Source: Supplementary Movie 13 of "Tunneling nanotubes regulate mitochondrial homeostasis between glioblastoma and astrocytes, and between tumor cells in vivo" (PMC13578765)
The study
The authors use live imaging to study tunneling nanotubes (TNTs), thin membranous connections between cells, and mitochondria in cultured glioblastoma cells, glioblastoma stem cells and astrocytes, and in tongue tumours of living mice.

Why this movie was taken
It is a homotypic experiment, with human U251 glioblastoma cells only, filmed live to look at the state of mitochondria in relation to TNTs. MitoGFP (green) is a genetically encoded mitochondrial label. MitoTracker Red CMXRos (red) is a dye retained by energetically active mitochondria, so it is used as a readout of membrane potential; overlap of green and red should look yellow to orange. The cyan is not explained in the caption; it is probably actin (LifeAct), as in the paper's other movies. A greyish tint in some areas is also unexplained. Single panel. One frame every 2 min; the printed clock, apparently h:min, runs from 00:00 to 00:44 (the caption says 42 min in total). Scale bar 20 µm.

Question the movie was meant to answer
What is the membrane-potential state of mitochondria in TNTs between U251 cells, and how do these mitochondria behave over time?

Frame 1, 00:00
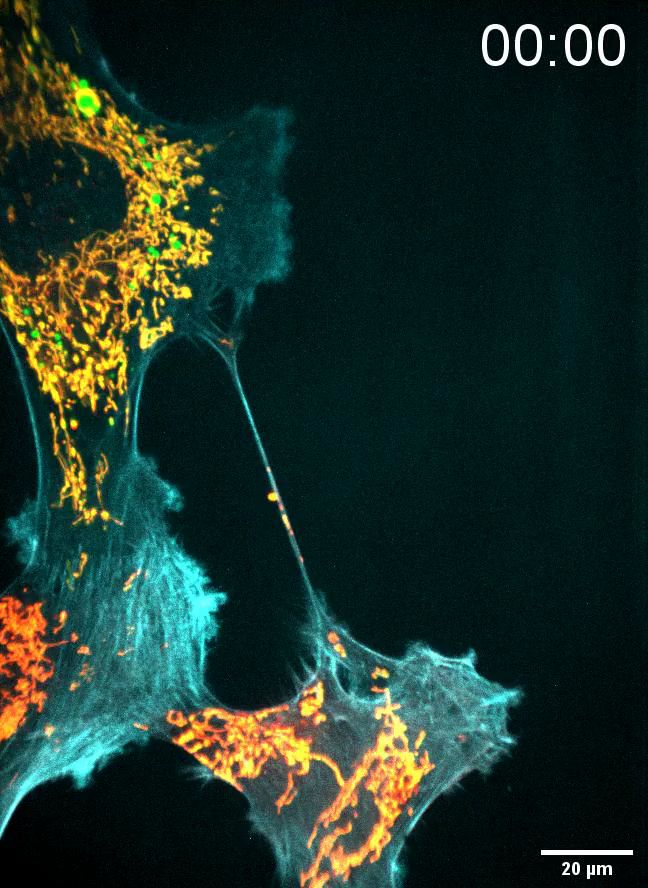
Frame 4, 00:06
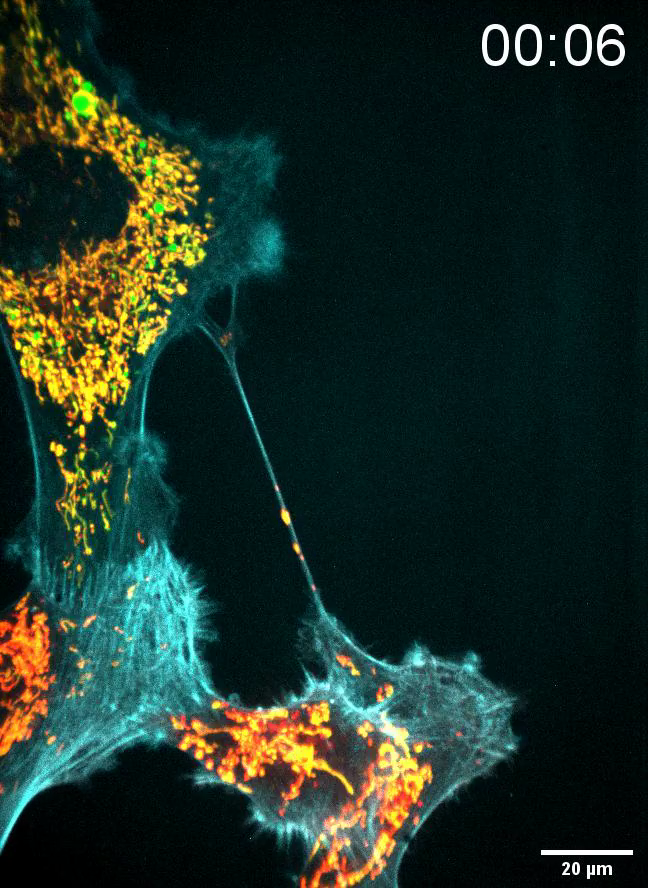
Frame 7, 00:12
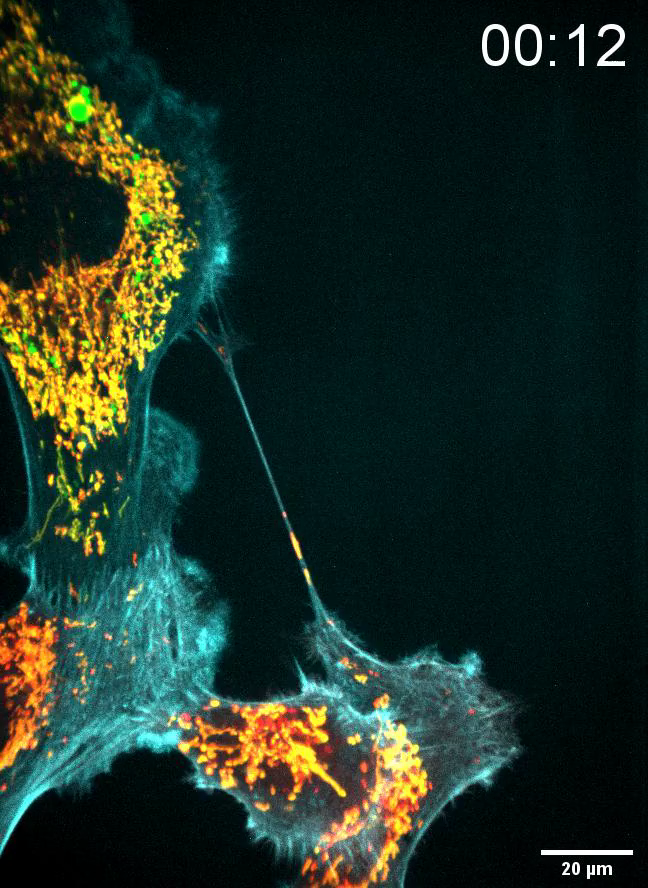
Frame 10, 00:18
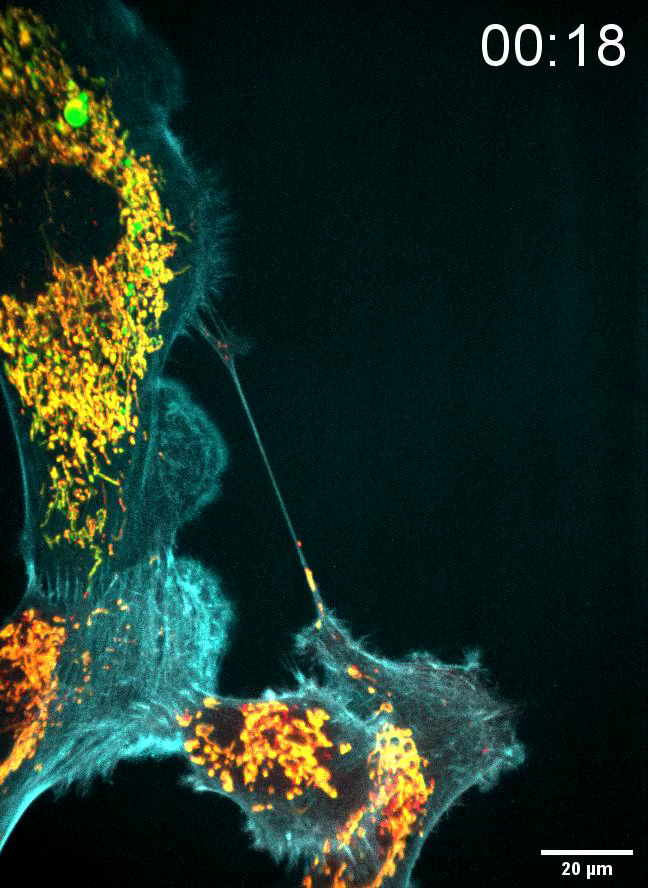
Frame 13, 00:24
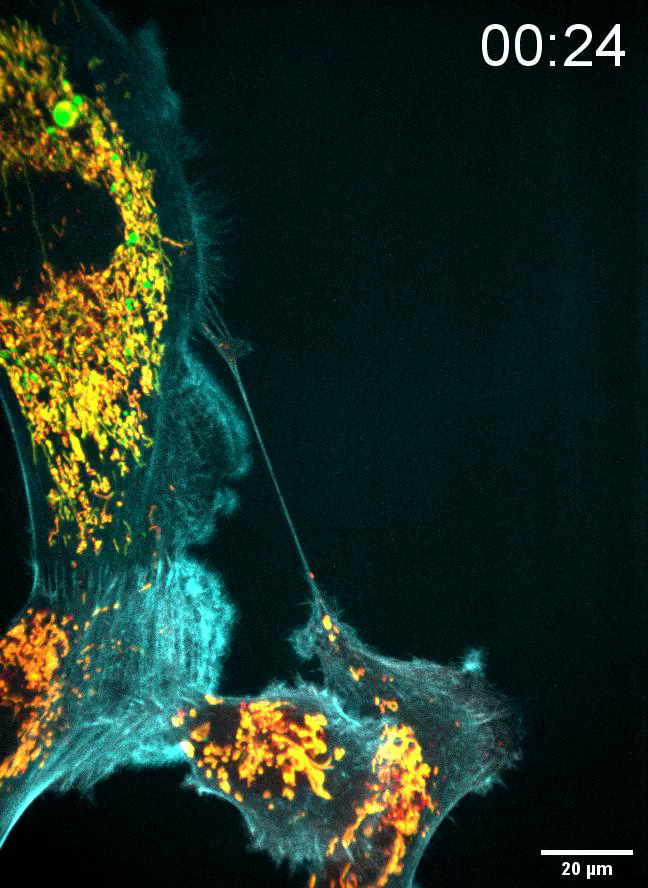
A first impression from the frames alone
Mitochondria and dye-only bodies travel as one convoy with shared changes of speed. Seen: double-labelled mitochondria and tiny dye-positive bodies advance toward the lower cell near 1 µm/min, nearly keep their spacing, slow together by 00:06 and recover by 00:12, while the roots move much less. Known: independent motor cargoes usually pause and change speed separately, and actin flow in many lamellae is of this order. Inference: the carrier may be flow of the tube's actin core, membrane or fluid rather than a motor on each mitochondrion. Their spacing loosens by 00:18, so a rigid link is unlikely.

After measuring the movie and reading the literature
Mitochondria cross a cell bridge as one convoy
In two of six films, mitochondria and smaller bodies inside a thin bridge between tumour cells change speed together, and the bridge's actin pattern drifts the same way, which hints at, but does not prove, a shared moving carrier.

What cannot be settled comes first. No movie has marked actin, marked membrane, fast frames or an inhibitor, so what moves the cargo is untested.

What is seen is a convoy, in 2 of 6 movies. In Movie 13 two mitochondria and two dye-positive bodies move toward the lower cell at about 1.0-1.25 µm/min. All four are slowest between 00:04 and 00:06 and recover by 00:12. Step speeds of three of them correlate at 0.91-0.93 on the shaft, and shuffled step order rarely matches this (p about 0.001 or less), though this is one tube and eight steps. Pairs correlate less over all nine frames (0.14-0.91). Nearby stress fibres are still. The lower root slides in the first two steps, so part of the early speed is the tube end being drawn in, but the dip remains. The gaps widen from 21.0 to 25.8 µm, so this is not a rigid chain.

In Movie 1 the two halves of another bridge change cargo speed together (r = 0.82-0.90 against a null below 0.3), also after frame 18 relative to the upper end. A pause I first read there depends on the reference point and is withdrawn: the tube may then be following its moving cell. Movie 2 speaks against a general rule, since its bodies move at position-dependent speeds. Movies 6, 7 and 8 were not a test.

Does the shaft move too? With bodies masked, Movie 1 actin texture matches cargo speed in three of five epochs, lags in one and disagrees in one. Step by step it fits the cargo shift better than no shift or shuffled shifts. In Movie 13 the texture drifts the same way but more slowly than cargo in the upper shaft, with scattered values nearer the cell. The shaft also dims more than reference actin, which would fit stretching, or actin loss before the bridge breaks.

The source paper reports similar speeds, stops, and no speed difference between single and grouped mitochondria, and reads this as active transport. Its Supplementary Fig. 6 shows this movie as four crops and a heatmap, for membrane potential; it states no synchrony or actin motion. Cargo sharing one speed on flowing actin is known for virus particles on filopodia, while lymphoma nanotube data favour kinesin and myosin VI.

My judgement: the convoy is real in these two tubes. A shared moving carrier is the best reading at about 50%, with motors (25%) and pulling by the end cells (20%) still open.

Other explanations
1. Separate motors under common regulation, or a motor-pulled elastic chain (about 25%). For: kinesin/myosin VI inhibition slows tube mitochondria in B-lymphoma cells; the source reads its tracks as active transport. Against: actin texture drifts too. Not excluded.
2. The end cells pull or re-tension the whole tube (about 20%). For: the Movie 13 root slides in steps 1-2. In Movie 1 frames 10-17 cargo moves -2 to -2.5 px/frame in the image but 0 relative to my hand-set upper end, so there tube and cargo may simply follow the moving cell. Against: in Movie 13 cargo moves 9-14 px/frame after the root stops; in Movie 1 halves still agree after frame 18. The cell-motion correction in a check is weak, because registration of the saturated cell returned near-zero motion where the hand-set end moved.
3. Drift, uneven clock or axis fitting alone (about 5%).
Actin, membrane and luminal flow are not separable here.

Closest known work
Nearest: PMC2518865 (opened). Virus particles outside HeLa filopodia move at 2.2 µm/min, always at the same speed on one protrusion, matching photoactivated-actin flow (2.5 µm/min); under inhibition all particles on a filopodium stop or slow. Same: shared speed on an actin belt. Left as new: mitochondria in a cell-to-cell bridge with shared speed changes, and only provisional actin co-drift.
PMC11011538 (opened): B-lymphoma nanotube mitochondria, 28 nm/s, slowed by kinesin and myosin VI inhibition, not by myosin II inhibition; a motor model that opposes mine; only independent mitochondria used for velocity.
PMC13105407 (passages opened): review; vesicle and organelle transport thought to rely on myosin motors.
PMC6334941 (abstract only): theory of solid bodies in membrane tethers.
PMC13578765 (source, opened).

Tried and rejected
WITHDRAWN: my earlier "shared 14-minute pause" in Movie 1. It exists only relative to a hand-set upper end; with a fixed anchor cargo moves 2-2.5 px/frame then. Also withdrawn: actin matching cargo in four of five epochs; the stricter run gives three.
Rejected: stage drift; rigid chain; actin moving at cargo speed along all of the Movie 13 shaft.
Weak or unusable: Movie 2 actin correlations (r mostly 0.1-0.5); mass-balance speeds from shaft dimming (1-7 px/frame, higher than texture; bleaching and turnover unknown); single-body tracks in Movie 1, several lost (r 0.38-0.68 at 3-frame window); partial correlation on cell motion (estimate unreliable); synthetic texture test was cleaner than the real data; wide-mask first epoch gave no value. Shared cell movement can raise the fixed-anchor Movie 1 correlations.

